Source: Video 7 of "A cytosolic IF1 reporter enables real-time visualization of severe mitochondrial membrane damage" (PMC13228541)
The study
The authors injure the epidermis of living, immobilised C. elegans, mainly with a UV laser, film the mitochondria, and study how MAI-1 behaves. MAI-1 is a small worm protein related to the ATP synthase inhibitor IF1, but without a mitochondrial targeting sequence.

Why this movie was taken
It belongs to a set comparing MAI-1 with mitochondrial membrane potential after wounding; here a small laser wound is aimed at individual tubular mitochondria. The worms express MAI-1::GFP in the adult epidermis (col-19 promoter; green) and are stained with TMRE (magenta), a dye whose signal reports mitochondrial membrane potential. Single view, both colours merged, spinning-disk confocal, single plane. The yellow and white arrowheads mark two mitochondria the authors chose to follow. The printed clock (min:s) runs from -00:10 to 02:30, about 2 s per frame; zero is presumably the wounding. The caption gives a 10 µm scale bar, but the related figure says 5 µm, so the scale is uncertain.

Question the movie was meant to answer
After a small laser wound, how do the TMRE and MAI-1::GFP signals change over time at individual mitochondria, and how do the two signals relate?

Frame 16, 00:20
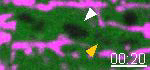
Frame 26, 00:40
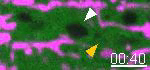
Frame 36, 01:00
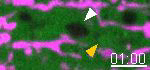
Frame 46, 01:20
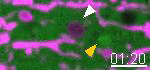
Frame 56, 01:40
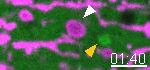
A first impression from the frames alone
An energised neighbour appears to send a thin process to the far remnant just before that remnant regains potential. Seen: the upper prong of the intact cluster, blunt after wounding, becomes a thin TMRE-positive line pointing at the dark far remnant from about 00:54-01:06. The remnant regains TMRE at about 01:10, when the line seems to reach or nearly reach it, and the line is still there later. The far remnant is also the first and fastest to recover. The earlier notes said no joining was visible. Inference: contact or fusion with a healthy mitochondrion may restore potential, through shared inner membrane, supplied matrix or charge, instead of self-resealing alone. The process is near the resolution limit, so a pre-existing thin tubule coming into focus is possible.

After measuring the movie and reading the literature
A mitochondrial prong points at a recovering fragment
In one wounded worm skin cell, a thin prong of a charged mitochondrion points at a damaged fragment before that fragment regains charge, but two other fragments begin to recover within seconds of it, so the movie does not show that the prong rescued it.

The tests that would decide the claim come first: z-stacks, matrix transfer from the neighbour, and TMRE recovery without fusion proteins. None can be run on this movie. The claim rests on one prong and one remnant.

A laser pulse discharges one tubular mitochondrion. Its pieces round up, and some take up TMRE again. The upper prong of an intact neighbouring cluster, thick after the wound, thins, tilts and reaches 3-4 pixels farther by about 00:48-00:54. That much is seen. Growth and tilt into the plane look alike here.

Contact is not shown, and not excluded. The gap from prong to remnant before recovery is 2.2-5.4 pixels, depending on how both edges are set; at no setting does it narrow. No TMRE bridge is visible before recovery. Afterwards a clear dip between them remains in only 9 of 36 frames, so later joining, or simply blur, is possible.

The better evidence is the comparison between pieces. The far, white-arrow and small middle pieces begin to recover within about 4 s, yet only one has a prong. The white-arrow piece lies within 1-2 pixels of an energised neighbour in projection for more than 40 s without recovering, and then rises more slowly. The middle piece is 9 pixels from any energised structure, although it may be something entering focus.

Several measurements go the other way. The far piece is the fastest of the large ones. The cluster's signal falls slightly during recovery. In Video 6, three or four of six measurable fragments recovered 5 pixels or more from energised neighbours, but the nearest one, at 1 pixel, recovered first, and distance did not predict onset in either direction (n=6). Onsets there spread over 75 s, which weakens a single shared trigger.

I therefore favour self-recovery of pieces whose inner membrane was or became sealed, at about 72%; this is an inference. The far piece is smaller, which might explain its speed. Light-induced reversible depolarisation is documented (PMC4244163). Rescue through the prong gets about 12%.

The paper shows this field in Fig. 5D and plots white-arrow recovery in Fig. 5F, to contrast recovery with MAI-1 recruitment. Passages searched do not discuss the prong or the route of recovery; Figs S1 and S4 do not show it. The nearest known result is OPA1-dependent equilibration between touching mitochondria (PMC3981180), so even true rescue would put a known mechanism in a new setting.

Verdict: the prong and the order of events are real; contact is unresolved; a causal link is unsupported.

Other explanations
A. Contact, inner-membrane fusion or electrical coupling through the prong: about 12%. For: direction, order, fastest recovery, points listed as AGAINST above. Against: near-synchronous onset in fragments without a prong; contact in projection did not rescue the white-arrow remnant for over 40 s; gap not narrowing; no TMRE bridge before recovery (red at background from x about 20 in frames 35-40).
B. Shared trigger (Ca2+ or ROS falling, permeability pore closing): compatible with the best explanation, and perhaps its cause. For: onsets within about 4 s. Against: Video 6 onsets spread from 135 to 210 s; the yellow-arrow remnant never recovers; no Ca2+ or ROS data.
C. A pre-existing thin tubule coming into focus: about 25% as the origin of the prong; compatible with A or the best explanation. Single plane, so untestable. Fixed mitochondria change little.
D. Smaller size makes the far remnant faster: 148 px against about 225 px; untestable with two.
E. Codec shapes the onset (square patch at frame 41); the recovery itself is real, as it is in the printed figure.

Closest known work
PMC3981180 (opened), nearest: OPA1-dependent potential equilibration between juxtaposed mitochondria without matrix mixing. Same: the proposed mechanism. Differs: cultured cells, spontaneous, direct juxtaposition. Left as new if true: rescue of a wound-depolarised fragment by an extension, in vivo; untested here.
PMC4244163 (opened): light-induced reversible depolarisation of mouse myotube mitochondria, reduced by cyclosporin A; fits self-recovery. Differs: no wound.
PMC7044169 (opened in passages): same tissue, reversible wound-induced fragmentation via Ca2+ and MIRO-1; no fragment-level repolarisation in the passages read.
PMC7478960 and PMC6513570 (abstracts only): thin mitochondrial tubulation, free-ended or connecting nanotunnels.
PMC13228541: source; recovery reported, prong not found.

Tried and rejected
Splice or keyframe at recovery: frame difference 7.9 to 9.0 at frame 41, against 18.2 at the wound. Global focus jump: controls change by a few percent. Filling front from the prong: none. Corrected from my first draft: (a) 'at least 5 of 6 contactless in Video 6' was wrong; one object was 99% arrowhead and is excluded, leaving 3-4 of 6; (b) 'dip mostly persists' was wrong; 9 of 36 frames; (c) the gap is threshold-dependent. Yellow-remnant onset in a check discarded: that mask overlaps the marker; a clean box stays at 24-31. Video 1 count (13 of 32) discarded: masks merge and drift. Video 6 object 6's distance may be overestimated because the a2 label hides that corner.

